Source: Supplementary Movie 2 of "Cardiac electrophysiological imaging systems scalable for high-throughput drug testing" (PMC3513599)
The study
The authors build low-cost optical systems that record membrane voltage and intracellular calcium in guinea pig hearts and heart slices, and test them with the calcium channel blocker nifedipine.

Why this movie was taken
It shows the single-camera system on a left ventricular slice (350 µm thick, cut parallel to the heart surface) before any nifedipine. The slice carries a voltage dye (di-4-ANBDQPQ) and a calcium dye (fura-4F AM); blebbistatin suppresses contraction. A point electrode paces it at 2 Hz; its position is not marked in the opening or closing frame. Blue and ultraviolet light alternate between exposures of one camera running at 195 frames per second, so the two signals are recorded nearly simultaneously. Left panel: voltage; right panel: calcium, same slice. Colours are normalised fluorescence intensity, spatially median filtered, on a black background; no colour bar, clock or scale bar is visible in those two frames. The playback rate and the direction of the colour scale are not stated.

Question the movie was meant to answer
Where and when do the voltage and calcium signals change across the slice after point stimulation, and how do the two compare?

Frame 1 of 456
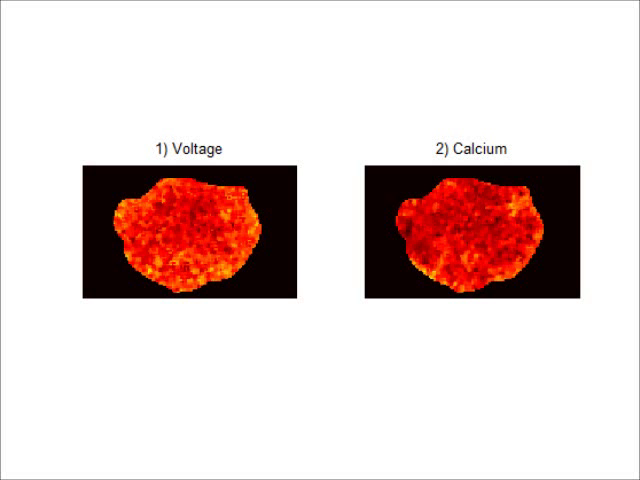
This slice is a thin sheet of guinea pig left ventricle, its myocytes joined end to end by gap junctions so that current from one depolarises the next. A pacing stimulus should open sodium channels in the cells under the electrode, and the action potential then spreads from cell to cell. In each myocyte, L-type calcium channels open during depolarisation, and the calcium entering triggers further release from the sarcoplasmic reticulum through ryanodine receptors. Calcium should therefore rise shortly after voltage, then fall as SERCA and sodium-calcium exchange clear it. Blebbistatin blocks myosin, so this coupling runs with little movement to distort the signals. No nifedipine is present, so the L-type step is intact, and the movie tests how closely calcium follows voltage across the tissue.

The slice now shows no activation front: neither signal has a sharp boundary between excited and unexcited muscle. Both are patchy, with scattered stronger values toward parts of the margin, and the calcium map is somewhat lower over much of the interior. The myocytes are probably resting between beats, but one frame cannot exclude a uniform plateau, because the scale's direction is unstated. The patchiness is more likely noise and uneven dye signal than real differences between cells.

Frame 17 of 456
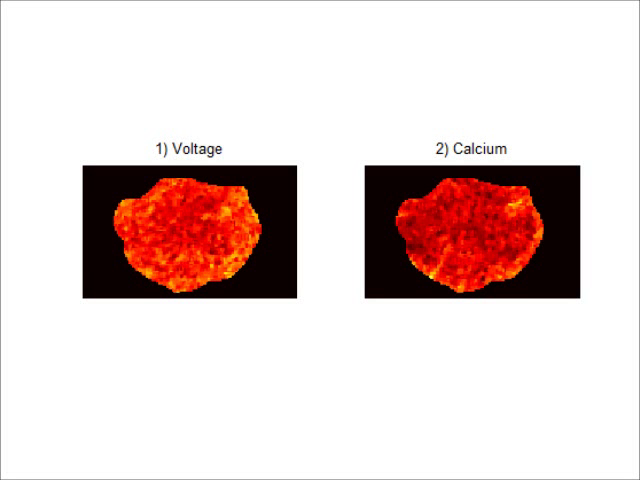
The slice still shows no activation front, so no paced beat has begun to spread through the myocytes. The voltage signal only flickers about the same level, with no trend. That favours resting membranes, though a steady plateau would look similar.

Calcium may be drifting slightly: its signal becomes a little lower over much of the interior, without a moving boundary. If lower values mean less calcium, this would fit the tail of an earlier transient, in which SERCA returns calcium to the sarcoplasmic reticulum and sodium-calcium exchange expels the rest after the membrane has repolarised. The change is small, so slow baseline drift or bleaching could also explain it.

The higher calcium patches near two parts of the margin stay in place throughout, so they are not random noise. Uneven dye loading or signal scaling probably explains them, but edge myocytes damaged by cutting and holding more resting calcium remain possible.

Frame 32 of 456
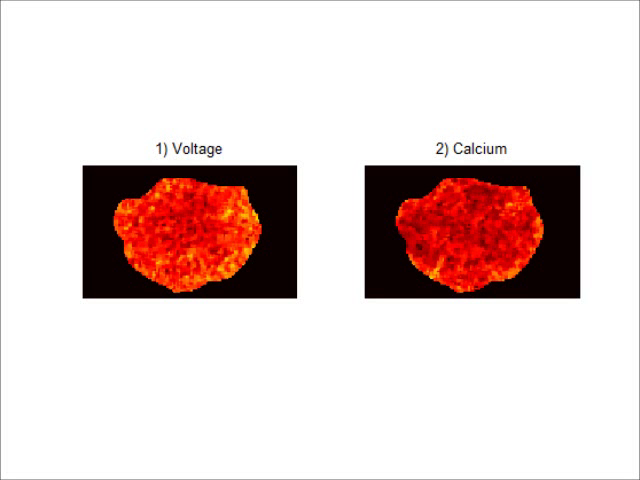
The myocytes still appear to be resting between paced beats. Voltage flickers around the same level across the slice, and no activation front enters either map. Both maps refresh only on every fifth frame, so each sample is held for five frames and few independent samples have passed. At 195 exposures per second a sample covers about 5 ms if it is one exposure, or 10 ms if it is a voltage-calcium pair, so only about 30 to 65 ms have been seen. That is too short to exclude a plateau by duration, although a plateau would be expected to sag and this voltage does not.

Calcium over the interior does not keep falling, so the earlier drift either levelled off, as at the end of a transient, or was never physiological. One higher patch near the margin fades gradually while the other persists. The fading patch could be muscle finishing calcium clearance late, but without a matching voltage change, local baseline drift or noise is as likely.

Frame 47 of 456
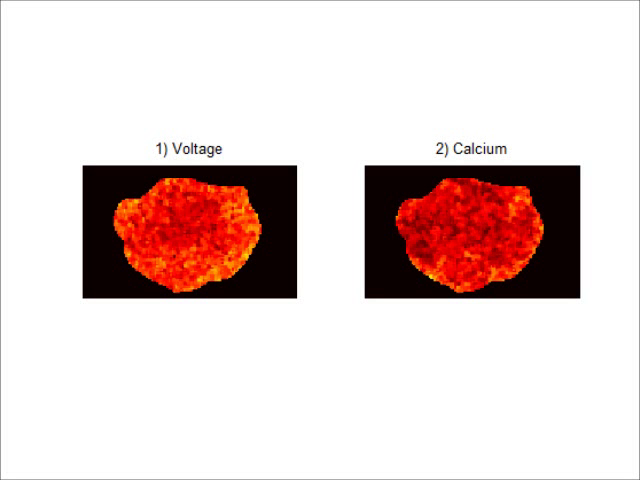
The myocytes show no paced beat in this interval either: voltage flickers about the same level and no front crosses the slice. With each sample held for five frames, only about 45 to 90 ms have passed since the start, well short of a 2 Hz cycle, so the missing stimulus needs no explanation. The level voltage still favours rest over a slowly sagging plateau.

Calcium in most interior myocytes shows no sustained rise. Small patches near the margin and in the lower interior strengthen slightly, but they do not spread and voltage does not change with them. Spontaneous sarcoplasmic reticulum release could be that local, but changes this slight are more likely noise. Parts of the same margin stay higher in both signals, which probably reflects scaling of dim edge tissue, though injured myocytes could be both depolarised and calcium-loaded.

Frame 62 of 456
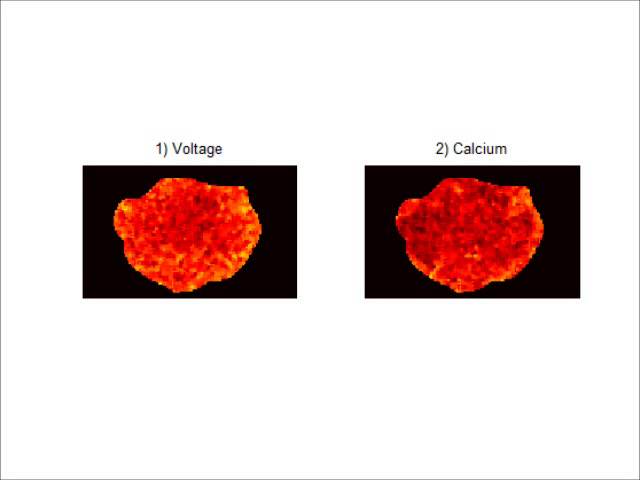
The slice still conducts no paced beat: voltage only flickers around one level, and no front crosses either map. About 60 to 125 ms have now passed, depending on whether a sample is one exposure or a voltage-calcium pair. This is still within the quiet part of a 2 Hz cycle, so there is no reason to suppose that a stimulus failed to capture the muscle. Rest between beats remains the likeliest state, because the voltage shows none of the gradual decline expected of a plateau.

Interior calcium stays low without a sustained trend. The small higher patch in the lower interior keeps its place and does not spread, which argues against a propagating calcium wave. Neighbouring samples share much of their noise, as if smoothed in time, so persistence over a few samples does not show that the patch is real. Slight shifts along the margin have no matching voltage step, so they are probably baseline fluctuation rather than release triggered by L-type calcium entry.

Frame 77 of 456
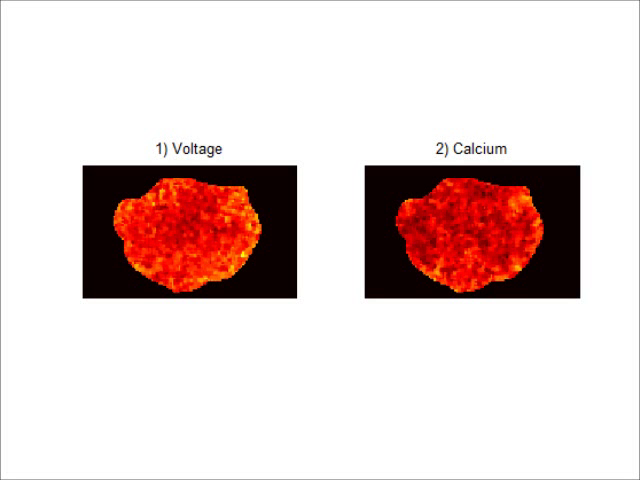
The myocytes remain electrically quiet, with no paced beat conducted through the slice: voltage flickers around one level and no front enters either map. Some 75 to 160 ms have now passed without an upstroke or repolarisation. That is not longer than a guinea pig ventricular action potential can last, so duration alone does not prove rest. The lack of any plateau decline over this time is the better argument for it.

Interior calcium shows no sustained rise, as expected if L-type channels are closed and the sarcoplasmic reticulum is holding its calcium. The small lower interior patch breaks up and blurs into its surroundings, so it was probably noise. The higher calcium near one shoulder of the slice persists without spreading, which still fits uneven dye signal or injured edge myocytes.

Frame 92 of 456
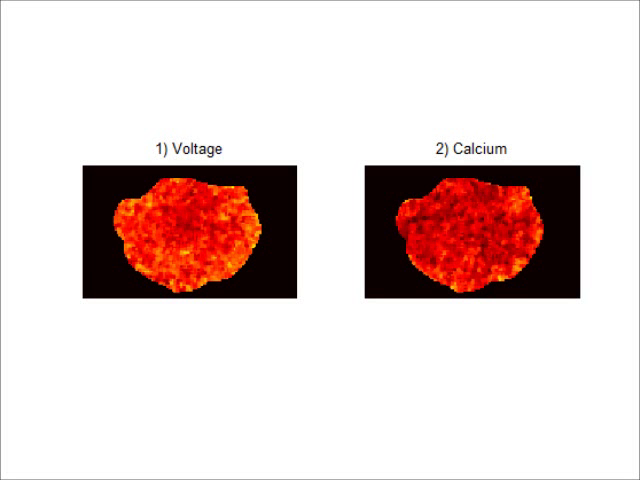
The myocytes remain electrically quiet through almost all of this interval: voltage flickers around the same level and no front crosses the slice. At the very last sample, the voltage averaged over the slice lifts slightly beyond its earlier flicker, without a clear boundary. This could be the first sign of excitation, since neighbouring samples appear smoothed together in time, but on its own it is too weak and diffuse to call a beat. Some 90 to 190 ms of quiet have now been seen.

Interior calcium shows no sustained trend, so there is no sign of release from the sarcoplasmic reticulum spreading between cells. The higher patch at the shoulder weakens slightly by the end without moving, and voltage there does not step with it. This is probably noise over uneven dye signal, and says little about whether the edge myocytes are injured.

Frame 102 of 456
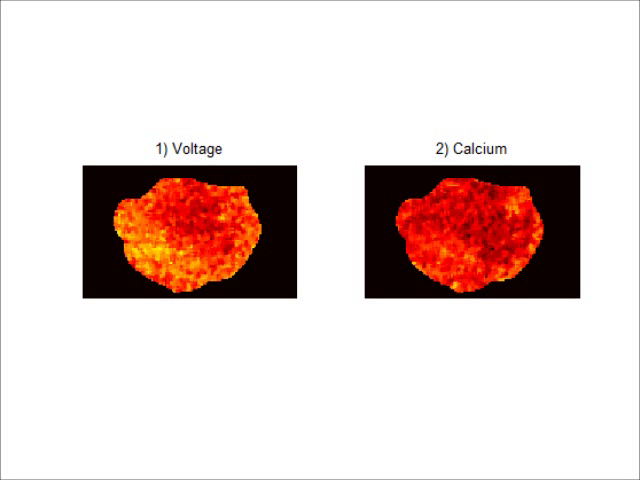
A paced beat is probably now starting in the slice's lower-left myocytes. Voltage there rises faintly at first, then clearly over a broad patch reaching the margin, while the upper interior stays at its resting level. This growing patch exceeds the earlier flicker and suggests that sodium channels are opening near the electrode and current is entering neighbours through gap junctions, though the electrode is unmarked and no sharp front has formed. Smoothing between samples probably makes the upstroke look slower than it is.

Calcium rises more weakly over much of the same region, most clearly at the end. That fits L-type entry beginning to trigger sarcoplasmic reticulum release, although optical crosstalk could add to such close overlap. The paired rise supports higher values meaning depolarisation and more calcium, and the preceding state being rest.

The quiet before this upstroke lasted about 95 to 195 ms, which leaves room at 2 Hz for a preceding action potential whether a sample is one exposure or a voltage-calcium pair.

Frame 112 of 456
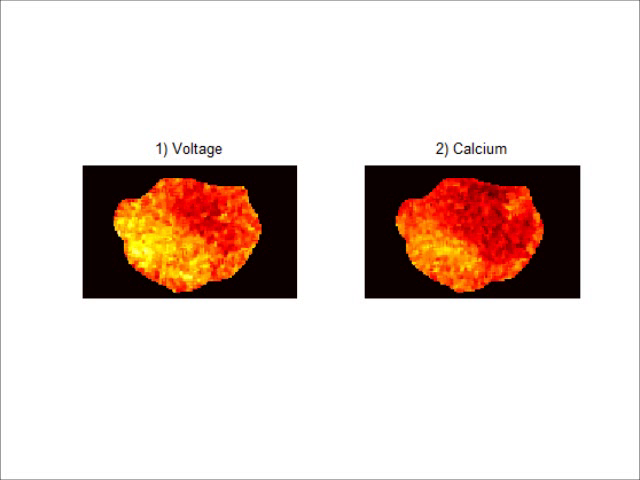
The paced beat is now propagating: depolarised muscle extends from the lower left toward the slice's centre and bottom margin, while the upper-right interior is still at rest. A diagonal boundary separates the two, as expected when gap-junction current from excited myocytes brings their neighbours to sodium channel threshold. The origin suggests an electrode near the lower-left margin.

Calcium rises behind the same boundary, but over a smaller area and less completely: by the end the far left muscle has finished its voltage upstroke while its calcium has climbed only about halfway. This lag fits L-type entry triggering sarcoplasmic reticulum release after the upstroke, and since the patterns differ, crosstalk alone cannot explain the calcium signal. In rat hearts carrying the same voltage dye with the related calcium dye fura-2, single-dye controls showed no crosstalk (PMC3167353). The higher calcium at the opposite shoulder barely changes, so it is not part of the front.

The front advances in steps of one sample every five frames, so its motion between steps is not resolved.

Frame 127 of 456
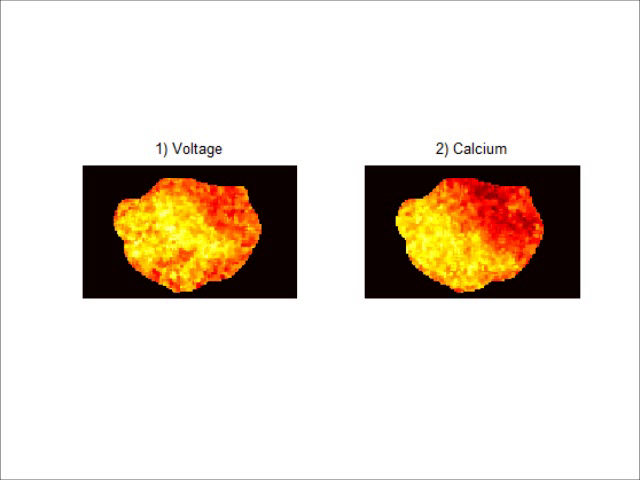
The action potential has now spread through most of the slice, with calcium release following. Depolarised muscle reaches past the centre toward the upper and right margins, and the upper-right myocytes, the last to respond, are only partly depolarised. The steady advance away from the lower left supports cell-to-cell conduction from an electrode there rather than simultaneous excitation.

Calcium trails along the same diagonal. The far left myocytes, depolarised before their calcium had risen, now show a strong transient, whereas in the upper centre voltage is already high and calcium is only starting to climb. This order fits L-type entry triggering ryanodine receptor release, and it further weakens crosstalk as the main explanation. Calcium in the upper-right interior remains near rest.

Voltage looks patchily lower along the bottom margin while calcium there stays high. Because guinea pig ventricle normally shows little early repolarisation, weak signal or noise is likelier than true recovery.

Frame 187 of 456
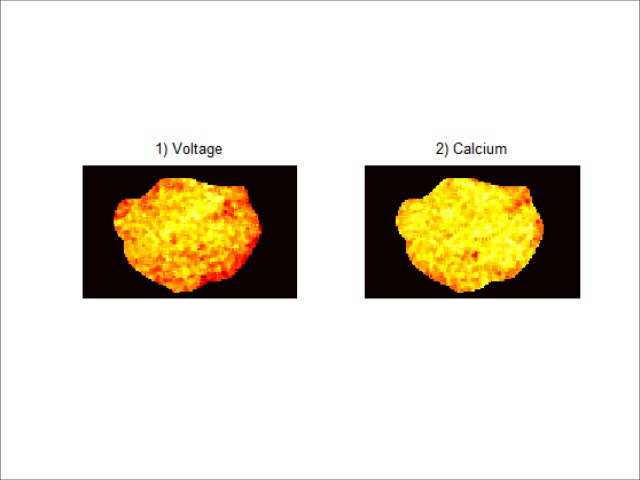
The slice is now fully excited and its myocytes are in the action potential plateau, when L-type calcium current roughly balances outward potassium current. Depolarisation reaches the upper-right muscle first. Calcium there is still partial when voltage is already high, then catches up about 10 frames, or two samples, later, so calcium release follows the electrical wave into the last-activated cells. No repolarisation front has appeared.

Calcium peaks around frame 167 and then begins to ease. The lower-left muscle, which released first, has already given back about a quarter of its rise by the end, while the right side is still close to its peak. Clearance by SERCA and sodium-calcium exchange therefore probably starts to win during the plateau, while the membrane is still depolarised. Voltage sags to roughly 75 to 90% of its rise over most of the interior, without a clear left-to-right order, as a slowly declining plateau would. The upper centre looks more depolarised mainly because its normalised rise is larger.

The muscle along the lower-right margin shows a clear calcium rise but no resolvable voltage change. A calcium transient there implies excited cells, so weak voltage signal at the edge explains it better than early repolarisation. Calcium at the upper-right shoulder, relatively high at rest, rises late and peaks lower than its surroundings, suggesting a small transient or poor dye signal there.

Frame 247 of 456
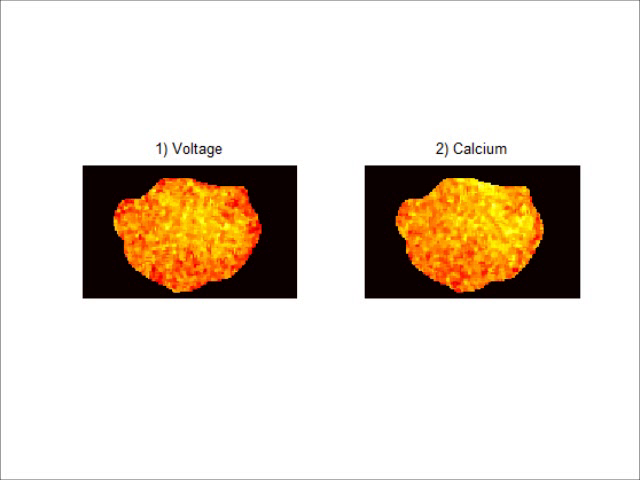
The slice is moving from plateau into slow recovery, with voltage and calcium both falling gradually to about two thirds of their rise. Voltage declines most in the lower and left muscle, while the centre and right side hold more depolarisation. No sharp repolarisation front crosses the slice, probably because L-type channels inactivate and delayed rectifier potassium current grows over a long phase in each myocyte, with gap junctions smoothing differences between neighbours.

Calcium continues to fall from the lower left, leaving the upper right highest. The muscle that released calcium first is thus clearing it first, presumably as release ends and SERCA and sodium-calcium exchange dominate. In the lower-left and lower muscle calcium falls as early as voltage, or slightly ahead of it, so the first part of clearance does not wait for repolarisation. The fall in both signals is now ordered roughly by activation, which makes uniform baseline drift a poor explanation.

Along the lower-right margin calcium falls while voltage merely flickers about the level it had before the beat, again as expected of excited muscle with too weak a voltage signal.

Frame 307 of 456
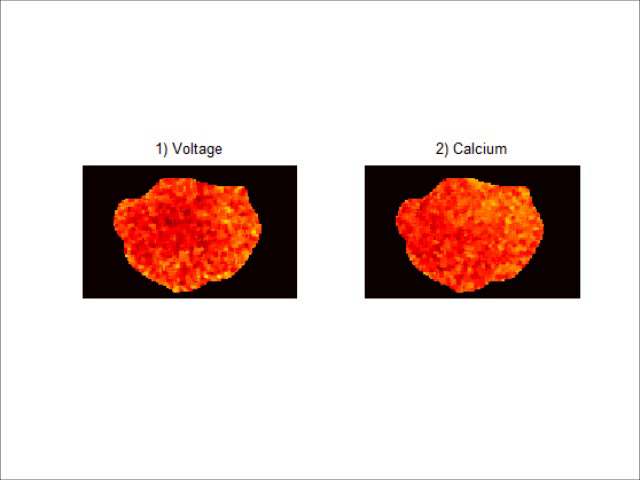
The slice is now repolarising in a broad wave that follows activation: voltage falls first in the left and lower-left muscle, then the centre, and last along the right side. By the end most of the interior is near rest. In each myocyte, delayed rectifier current probably now exceeds the fading L-type current, with inward rectifier current completing the return. Gap junctions should blur differences between neighbours, fitting the gradual boundary.

Calcium declines in the same direction but now lags, keeping nearly a third of its rise across the slice when voltage keeps under a tenth, and staying highest in the upper right. Repolarisation closes L-type channels and favours calcium extrusion by sodium-calcium exchange, while SERCA refills the sarcoplasmic reticulum. Slow dye unbinding could lengthen this tail.

Voltage at the margins stays higher than in the interior, supporting weak edge signal. The earlier quiet and this action potential together span about 300 frames, which must fit within 500 ms if every 2 Hz stimulus captures. That rules out a full 10 ms voltage-calcium pair per sample and favours one 5 ms exposure, or about 1 ms per frame.

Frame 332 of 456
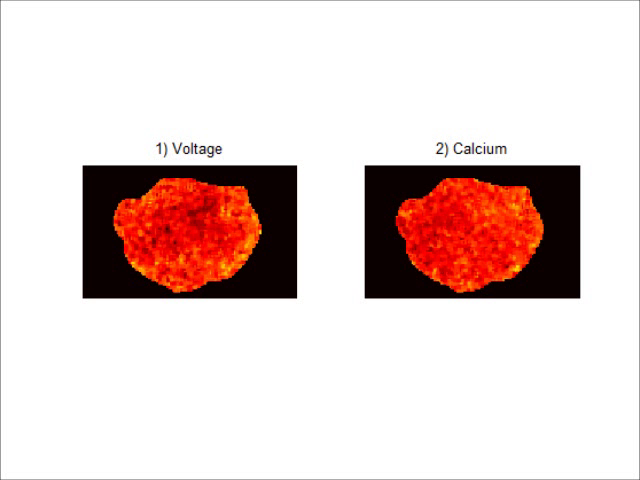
The last-activated myocytes are now finishing repolarisation, and the slice is returning to rest. Voltage falls across the right interior as the low region extends from the upper centre toward the upper right, leaving mainly a higher rim along the right and lower margins. Inward rectifier potassium current probably completes this return and then holds the membrane near rest, making sodium channels available again for the next stimulus.

Calcium keeps falling in the upper right after most voltage there has dropped. The left-to-right difference narrows but remains: parts of the upper right still hold about a quarter to a third of their calcium rise, against less in most of the left and lower muscle. This fits SERCA and sodium-calcium exchange still working in the cells that released calcium last, although slow dye unbinding may lengthen the tail.

The upper centre, which held the highest voltage late in the plateau, now reads among the lowest. Its earlier excess therefore reflects a larger normalised signal at least in part, rather than later activation alone. The remaining rim does not advance inward, so it is more likely weak edge signal than a new beat.

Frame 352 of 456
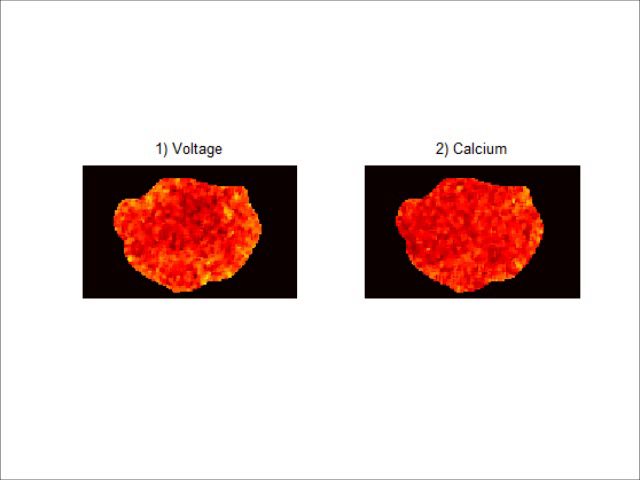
The myocytes are now electrically near rest while their calcium clearance finishes. Voltage makes no further large fall, but calcium keeps declining through the right-hand interior, so the tail of the transient outlasts repolarisation. With L-type channels presumably closed, SERCA and sodium-calcium exchange can remove calcium with little new entry; slow dye unbinding may still prolong the tail. The left-to-right calcium difference largely fades across the interior, leaving higher values along the right margin and upper-right shoulder.

That shoulder was also relatively high before the beat but low at its peak, which favours a small or poorly reported transient there over late clearance alone.

Voltage rises slightly around much of the rim and lower muscle, while the upper centre stays low. The rise does not spread from the presumed pacing site and calcium does not follow, so baseline drift or weak edge signal is likelier than another beat.

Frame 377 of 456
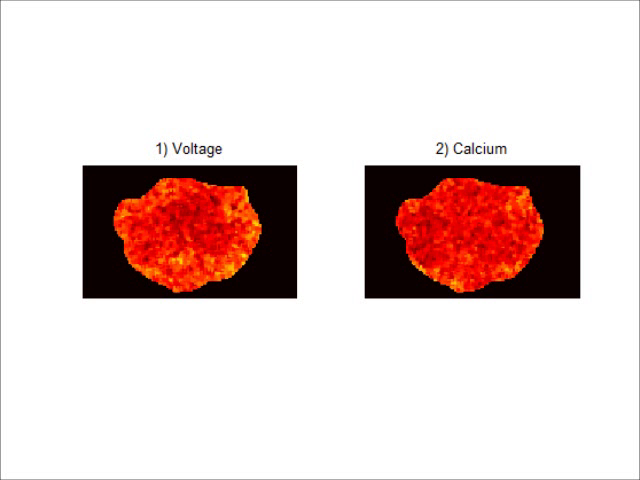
The myocytes are now in diastole. The membranes stay near rest, no activation front crosses either map, and calcium has lost about nine tenths of its rise. Its decline in the right-hand interior has slowed, leaving the interior low and fairly even, so SERCA and sodium-calcium exchange have probably finished most of this beat's clearance, with a small slow tail remaining. Sodium channels should by now have recovered, leaving the tissue ready for the next stimulus.

Voltage remains somewhat higher in the lower muscle and along the right rim than in the upper centre, but it flickers without spreading. Calcium at the bottom tip strengthens only slightly at the end, while the left interior stays low. Neither resembles the broad paired rise that began the last beat, so weak edge signal or drift is likelier. The shoulder's calcium also fluctuates in place, consistent with a poor local signal.

About 275 frames have passed since the upstroke. At roughly 1 ms per frame that is some 285 ms, so at 2 Hz the next stimulus is still about 215 ms away.

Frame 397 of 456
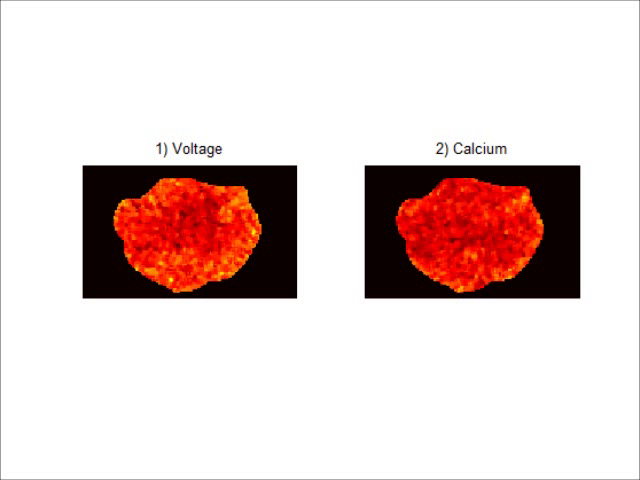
The myocytes remain in diastole, with no paced beat starting. Voltage flickers around its resting level, and the lower-left muscle, where the last beat began, shows no broad paired rise in voltage and calcium. Inward rectifier current is probably holding the membrane near rest, leaving sodium channels available for the next stimulus.

Calcium in the interior dips slightly further, mainly in a central band, while the left interior no longer stands out as lowest. The last of the left-to-right clearance difference has therefore probably gone, though a change this small could be noise. Higher calcium persists along the margin and at the upper-right shoulder without spreading, much as it did before the beat, which again favours uneven signal there over ongoing release.

About 295 frames have passed since the upstroke. At roughly 1 ms per frame this is some 305 ms, so at 2 Hz no stimulus is due and a missed one need not be invoked.

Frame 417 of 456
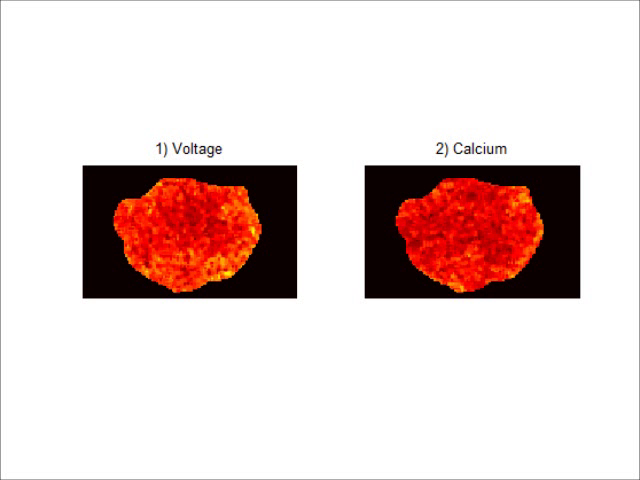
The myocytes remain in diastole: no front enters either map, and the lower-left muscle where the last beat began shows no paired rise in voltage and calcium. Interior calcium flickers slightly above its level before the beat, so there is no sign of sarcoplasmic reticulum release spreading between cells. Voltage patches along the lower-right margin strengthen slightly by the end, but calcium does not follow and the patches do not advance, so weak edge signal is likelier than excitation.

Both maps still change once every five frames. If each sample were a 10 ms voltage-calcium pair, the next 2 Hz beat would have started near frame 343, and none did. If each sample is one 5 ms exposure, a movie frame is about 1 ms. The action potential then took about 180 ms from half-rise to 80% recovery, plausible for guinea pig ventricle, and about 330 ms have passed since the upstroke, so none is due.

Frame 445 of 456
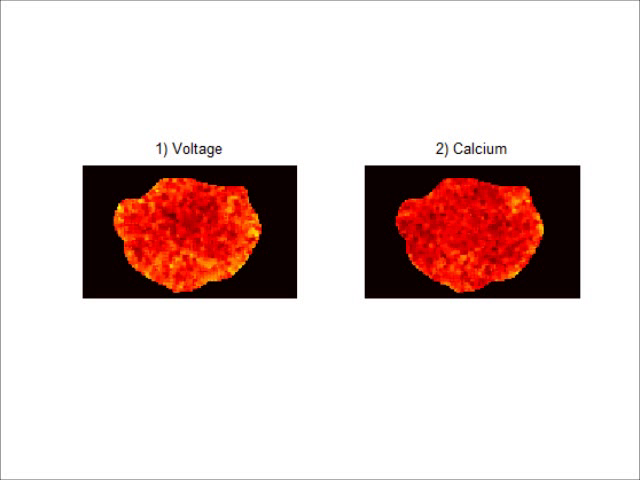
The myocytes remain in diastole, with no new beat conducted: the membranes stay near rest and interior calcium flickers near its floor without a spreading rise. Voltage reads slightly higher along the left margin and in the lower muscle, close to where the last beat began. The right rim is also high, however, the patches do not grow into a front, and calcium in the lower left does not follow. Baseline drift or weak edge signal is therefore likelier than the start of excitation. The calcium patch at the upper-right shoulder still fluctuates in place, so it gives no evidence of release passing to neighbouring cells.

About 345 frames have now passed since the upstroke. If every 2 Hz stimulus captures, each frame must cover less than about 1.5 ms, which agrees with the estimate of roughly 1 ms and again excludes 10 ms per sample.

